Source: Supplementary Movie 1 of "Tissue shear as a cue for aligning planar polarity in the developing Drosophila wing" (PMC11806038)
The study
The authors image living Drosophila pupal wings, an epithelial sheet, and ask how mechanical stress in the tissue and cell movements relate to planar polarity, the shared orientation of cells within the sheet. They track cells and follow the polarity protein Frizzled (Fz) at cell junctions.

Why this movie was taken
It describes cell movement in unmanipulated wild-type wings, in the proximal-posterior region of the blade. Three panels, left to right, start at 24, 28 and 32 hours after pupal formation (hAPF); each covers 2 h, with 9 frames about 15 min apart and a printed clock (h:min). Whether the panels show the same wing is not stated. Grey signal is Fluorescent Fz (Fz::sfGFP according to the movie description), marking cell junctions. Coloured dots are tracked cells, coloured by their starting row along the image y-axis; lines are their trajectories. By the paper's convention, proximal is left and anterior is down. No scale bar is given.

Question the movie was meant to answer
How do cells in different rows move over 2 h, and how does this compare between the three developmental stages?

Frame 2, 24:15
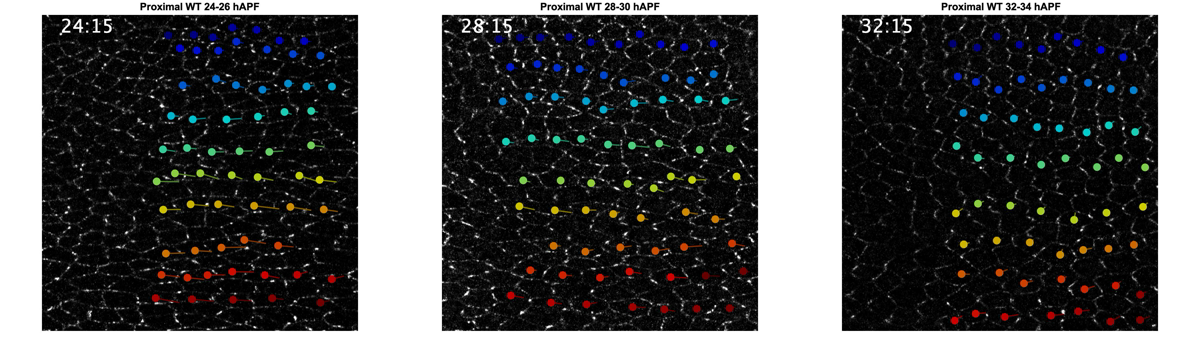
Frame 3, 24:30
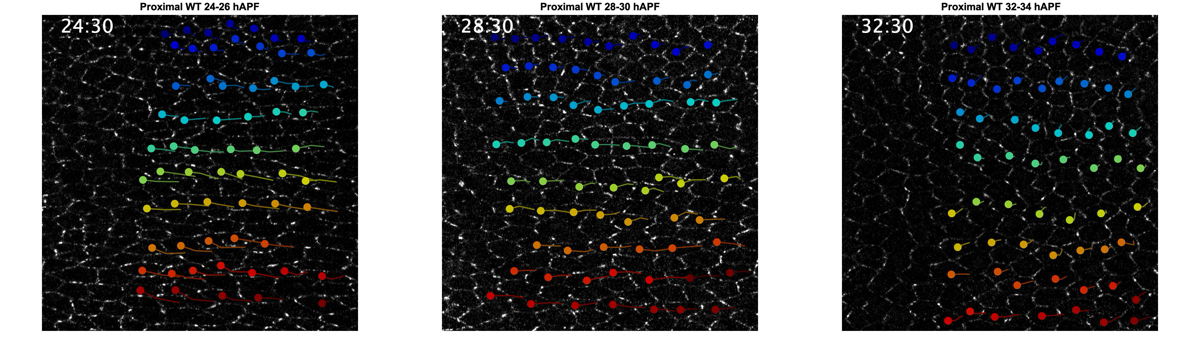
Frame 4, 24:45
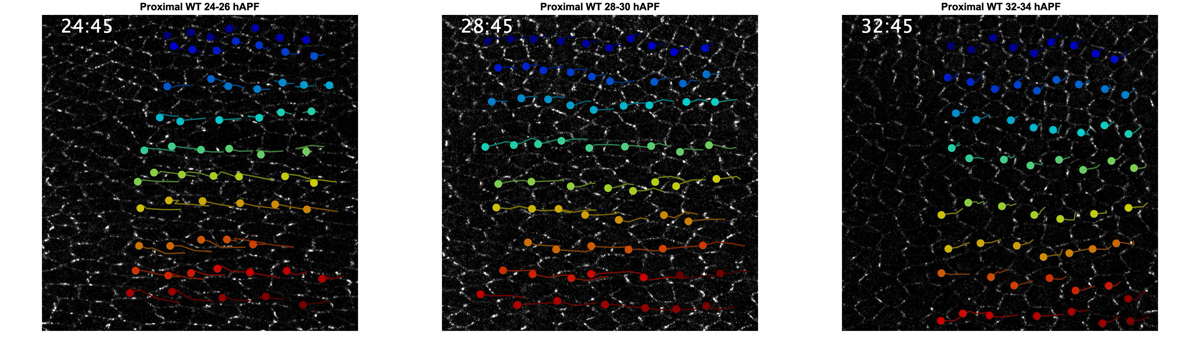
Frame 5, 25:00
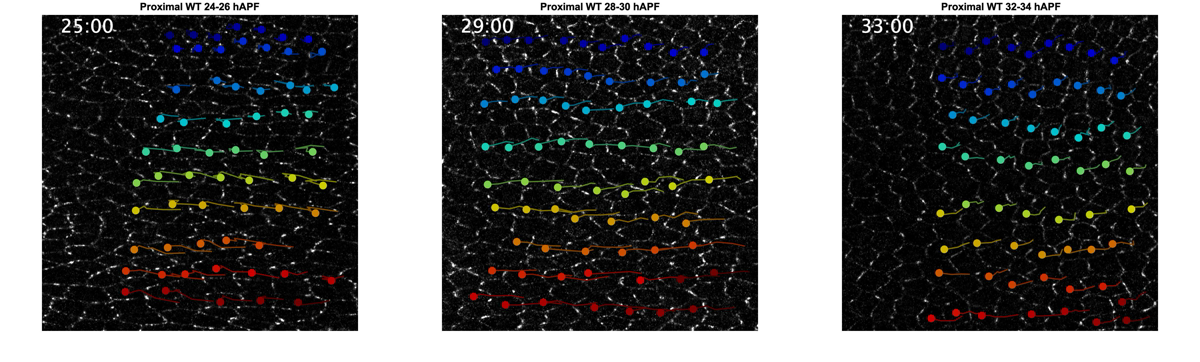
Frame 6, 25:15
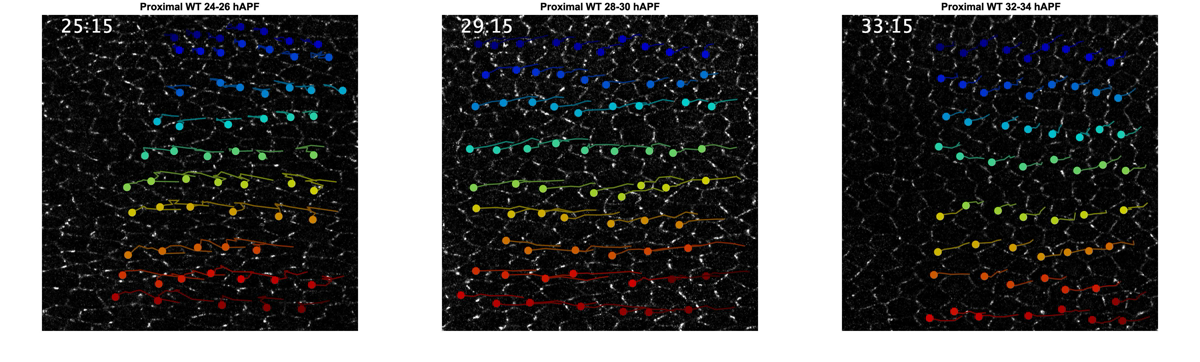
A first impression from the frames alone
Rows stretch proximodistally during the stall, not during the fast flow. Seen: dot spacings estimated from the close-ups change little from 24:00 to 24:30. Pooled over six rows, the span of the first three cells then rises by roughly a fifth by 25:15 and stays about flat through the 25:45 surge. The notes report about a fifth net lengthening but treat it as spread over the two hours. Inference: if the stall were simply a drop in hinge pull with elastic recoil, the tissue should shorten along the pull axis. Lengthening while distal cells slip back fits better with the hinge-ward end being held while something distal pulls, or with a passive yielding step. This weakens the recoil explanation in the notes. Few cells were used, and a tilt or focus change could mimic part of it.

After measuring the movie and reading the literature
Wing patch lengthens even while its drift pauses
In one recording of a fly pupal wing, a patch near the hinge lengthened by about a sixth over two hours, partly while its movement across the image had paused but also, in parts of the patch, while it moved fastest, so the pause does not show which side was pulling.

What could not be tested comes first. There is one WT proximal wing at 24-26 h, no landmark, no z-stack and no cut, so drift, tilt and the side that pulls are all untested. Supplementary Fig. 5 was read only as a caption.

The first reader saw hinge-ward cells move apart while the patch's march toward the hinge stalled, and not while it surged. Re-tracking the dots reproduces the number: over 18 cells in six rows, the span is flat to 24:30, gains 0.21±0.05 by 25:15, and changes by 0.05±0.03 through the surge. All six rows are longer at 25:15.

Tissue-wide, the picture is less clean. Tracking the image texture with dots masked, a method that recovers known stretches, gives 4.0% and 4.3% in the two intervals of 24:30-25:00, none at 25:00-25:30, and 3.9% in the fastest interval. Across 8 intervals strain is unrelated to speed. Zones disagree. Hinge-ward dots and the fixed left half stretch mainly in the stall, as the reader said; image flow moving with the same hinge-ward cells stretches in the surge too (0.046±0.015), as does the distal part. So stretching in the stall is confirmed for two of three intervals; "not during the fast flow" fails for the panel and is unsettled for its hinge-ward part.

Who pulls? Lengthening at 24:30-25:00 speaks against simple spring-back of this patch. But in the stall all five row bands slow together, three reverse, and the speed difference between rows persists, as a common translation added to tissue flow would give. That is inference: row differences do vary later, so some real speed change is likely. Without a landmark, "held at the hinge" cannot be separated from camera or wing motion.

The extension itself is expected. A p120ctn proximal wing lengthens in 8 of 8 intervals (+14.7%), and WT distal tissue hardly at all (+1.5%). The 28 h panel shows a step without a stall. The paper states that hinge contraction elongates the blade, and Etournay and colleagues resolved the PD shear into cell behaviours. The source paper plots the mean size of this component and sets it aside.

Cautions: 85 of 399 dot steps lack image support, and two distal dots jump cells. Area grew about 8% in the step with almost no narrowing, so tilt stays open. I score it low: known extension, uneven in one recording, with a mechanism the movie cannot decide.

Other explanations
1. Hinge-ward tissue truly stretches mainly in the stall, by distal pull or yielding (about 15%). For: hinge-ward dots, 6 of 6 rows longer at 25:15, left half flat in the surge. Against: image flow moving with those cells stretches 0.046±0.015 in the surge; whole panel stretches equally then; none at 25:00-25:15.

2. Tilt, curvature or focus change (about 12%). For: area rises about 8% at 24:30-25:00 with almost no AP narrowing. Against: sharpness and brightness hold until 25:00. Not excluded.

3. Tracking error alone (about 5%). For: 85 of 399 dot steps lack image agreement, two proven jumps. Against: image flow finds the same 24:30-25:00 extension.

4. Elastic recoil (about 5%). For: distal zone slightly negative at 25:00-25:30 (-0.031±0.021, -0.036±0.011). Against: positive strain in the first two stall intervals.

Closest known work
Nearest: PMC4574473 (Etournay 2015, opened in passages). Same: pupal wing blade shape change under hinge contraction, with PD shear split into cell shape change, T1s and divisions; in phase II (26 hAPF example) T1s turn to the PD axis while cells relax. Its local maps are smoothed over 45 min. Different: whole blade. Left as new: only the uneven 15-min timing, in one wing and with conflicting zone measurements.
PMC11806038 (source, opened in passages): same movie; mean dvx/dx reported, not its time course.
PMC7617321 (opened in passages): hinge-contraction tension and oriented cell behaviours at 16-18 h.
PMC10843330 (opened in one passage): pupal wing stress and elongation; no returned passage on stalls.

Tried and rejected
First colour matching swapped identities and was replaced. Autocorrelation of cell spacing hinted at transient lengthening at 24:45-25:00, but its fit fell to about 0.5-0.77 and it is not used. Single-row spans are noisy. The middle broken row, a three-cell row and the two posterior margin rows were left out of the pool; the pool is therefore my choice of six rows and may not match the reader's six exactly. Image-flow noise: 32 h panel intervals range from -0.011 to 0.014.

